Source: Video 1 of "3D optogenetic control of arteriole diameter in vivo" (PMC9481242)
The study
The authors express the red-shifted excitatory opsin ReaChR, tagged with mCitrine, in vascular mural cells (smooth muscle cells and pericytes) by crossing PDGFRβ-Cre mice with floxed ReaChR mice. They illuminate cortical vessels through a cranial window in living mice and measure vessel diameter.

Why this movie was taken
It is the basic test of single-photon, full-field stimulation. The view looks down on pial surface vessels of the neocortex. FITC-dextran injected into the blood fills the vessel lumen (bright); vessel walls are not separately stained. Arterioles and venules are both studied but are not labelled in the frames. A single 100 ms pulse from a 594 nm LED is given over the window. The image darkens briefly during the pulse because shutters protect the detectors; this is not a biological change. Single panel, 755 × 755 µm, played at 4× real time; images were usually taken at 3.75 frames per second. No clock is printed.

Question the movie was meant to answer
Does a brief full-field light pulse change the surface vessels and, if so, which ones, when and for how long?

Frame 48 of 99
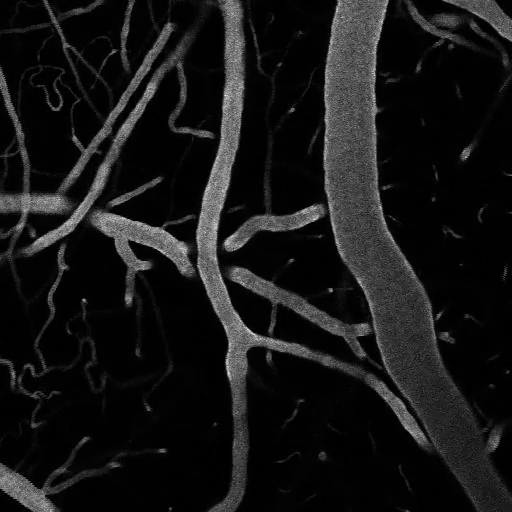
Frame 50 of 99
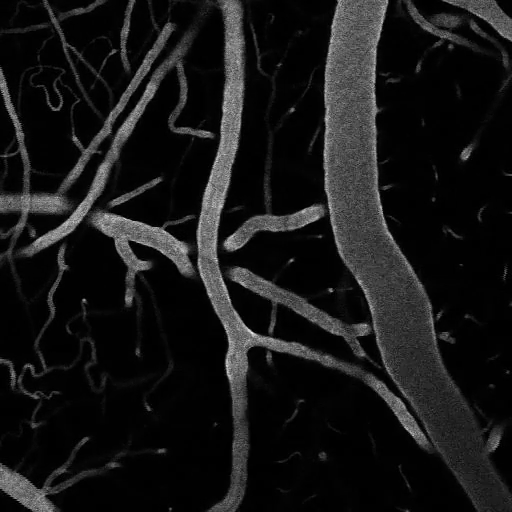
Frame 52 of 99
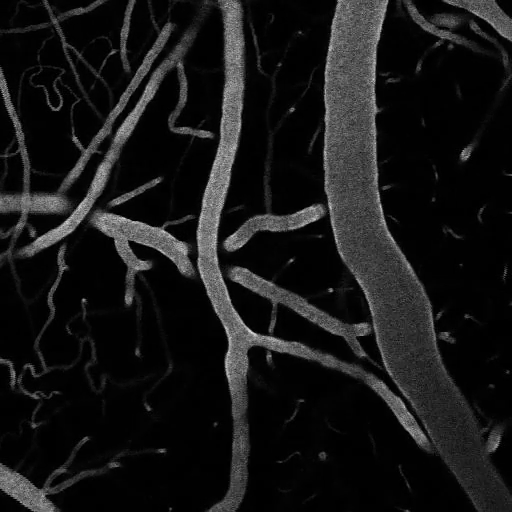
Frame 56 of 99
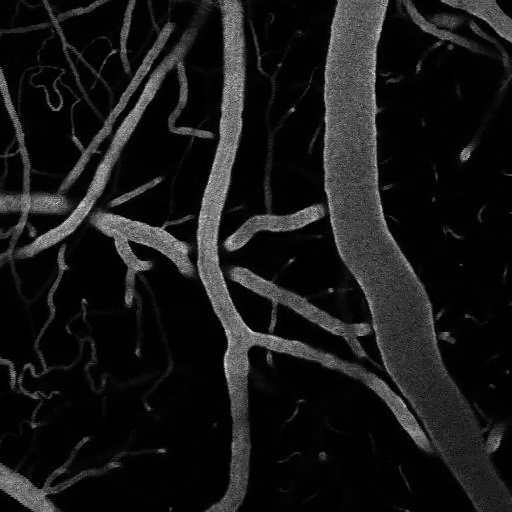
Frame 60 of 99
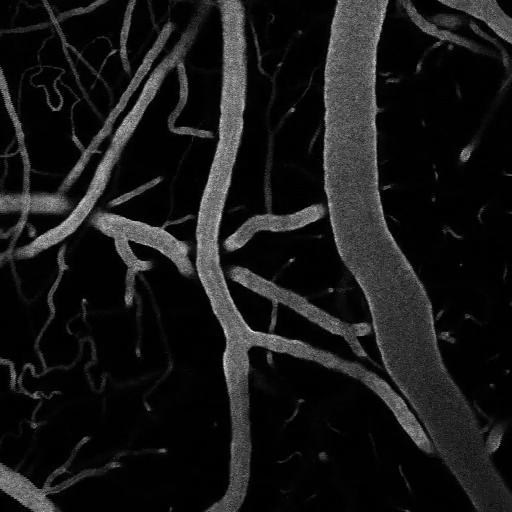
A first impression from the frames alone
Arterioles constrict together but let go in order of calibre, with the widest trunk last. Seen in frames: half of the narrowing is reached about 0.8 s after the dimming in nearly every segment. Reopening is spread over more than a second. The fine side branch and slanting arteriole are widening by frame 48, the continuation and branch by frames 50-52, and the central trunk only by frame 56. The trunk also loses proportionally less width (about 16% against 22-25%). Inference: one pulse sets a common start, but each wall has its own off-time. Possible reasons are thicker muscle, different opsin dose, slower calcium clearance or slower myosin dephosphorylation in the trunk. A relaxing signal conducted upstream from the smaller vessels, or lower trunk pressure once downstream resistance falls, could give the same order. The background predicts constriction but not this order. In function, early reopening of small vessels under a still-tight feeder would redistribute pressure along the tree.

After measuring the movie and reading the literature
Widest brain arteriole lets go last after light
After one light pulse squeezes the small surface arteries in this single recording of a mouse brain at nearly the same moment, the widest one reopens about 0.7 to 1.6 seconds after the five narrower ones measured, but two of the vessels first used to show this are really veins and the cause is untested.

The decisive tests, repeated pulses on the same tree with calcium and opsin measured per wall, cannot be run on these files. What follows is one pulse in one animal.

Constriction is nearly synchronous: half-narrowing falls at 0.6-1.0 s and is unrelated to diameter (rho 0.04). Release is not. The 34-um trunk is half recovered at 3.97 s, later than 5 of 5 other arteriolar stretches: branch 3.33, continuation 3.05, left arteriole 2.6-3.1, top stub 2.90 and a ~10-um arteriole 2.4 s. Noise error is under 0.1 s per block, and thresholds, separate walls and an intensity-based width agree. Single blocks overlap: 13 of 22 trunk blocks are later than every other block.

Two of the first reader's witnesses fail. The slanting 'arteriole' is marked a venule by the authors; it narrows ~5%, and its side branch has no resolvable dip.

'In order of calibre' is only partly right. Across eight stretches rho is 0.79, but without the trunk it is 0.68 (p 0.09). The 26-um continuation releases before the 20-um branch, and the top of the trunk releases early. A block as wide as the trunk just below the fork releases 0.75 s sooner, but it is one block at a bulge.

Other movies divide. At one other LED site a 12.5-um vessel recovers before a 20-um arteriole, and in 9 of 9 gaps between trains the small one ends nearer baseline; its type is unlabelled and it is partly saturated. With focal stimulation a 30-um trunk and a narrow stub half-recover within one image of each other, and Fig 4G/H shows no faster recovery in the stub. Powers differed.

Fig 2C plots these same vessels. The shallow trunk dip is there. By eye the branch leads and the trunk trails modestly, but branch and continuation are swapped relative to the movie. The movie's falling baseline and overshoot are missing from the figure, so it is probably another or an averaged trial. Overshoot peaks in the movie also come latest in the trunk (7.2 s). I infer that vasomotion contributes to the spread; slower relaxation of the trunk wall remains a close rival, and uneven light or opsin is not excluded. A conducted wave fits poorly, given no front in the trunk and a published dilation speed of ~1.15 mm/s.

Fig 10A and Fig 11 supplement 1 show only averages. No passage read discusses this order, and no search found it. It is a real single-trial pattern with limited repeat, a modest extension of known vessel-dependent kinetics.

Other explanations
1. Slower relaxation of wider arteriolar walls (~30%). For: trunk last of 6; diameter explains 64% of block variance and adds to a quadratic position surface (0.40 to 0.77); Videos 2/3. Against: continuation before branch; weak order without the trunk; focal half-recovery nearly tied; in Fig 4G/H the small stub recovers no faster than the wide trunk. Powers were unequal, so not decisive.
2. Uneven light or opsin dose (~15%). For: longest hold in the middle of the trunk, near the field centre; position alone explains 40% of variance. Against: distance coefficient only -0.06 s per SD once diameter is included; half-narrowing does not vary with distance; the trunk narrows proportionally less. Opsin is not visible in this movie, and Fig 1B shows another field.
3. Conducted relaxation, or trunk pressure falling as downstream resistance drops (~10%). For: order is broadly distal first. Against: no front within the trunk, whose upper end releases early; sensory-evoked retrograde dilation at ~1.15 mm/s would cross ~90 um in under 0.1 s. Flow and pressure were not measured.
4. Measurement artefact (~5%): thresholds, walls, drift, duplicate frames and pixel noise do not explain it.

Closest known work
Nearest paper opened: PMC9481242 (source). Same field and traces in Fig 2C, depth difference, and kinetics that differ between vascular zones. Left as new: only the stated release order among pial arterioles, trunk last, in one trial plus one other vessel pair.
PMC7481125 (opened): retrograde dilation along pial arteries at ~1.15 mm/s; distal first, but sensory-evoked and not release from constriction.
PMC10771846 (opened, keyword passages): mural-cell optogenetics with bulk flow readout; no calibre comparison.
PMC12096159 (opened, keyword passages): arteriolar vasomotion; no calibre order in the passages returned.
Not opened, only titles and openings seen: PMC5979753 (ChR2 in vascular muscle), PMC7201096 (pericyte ChR2), PMC5290324 (light alone dilates arterioles), PMC6345695 and PMC8289703 (arteriolar order and rhythmic diameter). Other papers named in the source, such as Hartmann 2021 and Hill 2015, were not found in the searches.

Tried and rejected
Drift and repeated frames: shift <=0.15 px, pairs collapsed. Threshold, single moving wall and overshoot bias: trunk stays last. Pixel noise: 0.03-0.07 s per block. Distance from field centre: little weight once diameter is included. Threshold and saturation in Videos 2/3: order holds at 30, 50 and 70%, though saturation of the small vessel cannot be undone. Left-arteriole blocks crossed by another vessel gave false times in a check and were re-drawn. Top-right arteriole (two usable blocks, 1.8 s) dropped as unreliable. First Video 4/5 script gave no output, rerun as a check. The 'third' vessel in Videos 2/3 showed no measurable constriction and is not counted. Fig 2C values are by eye.

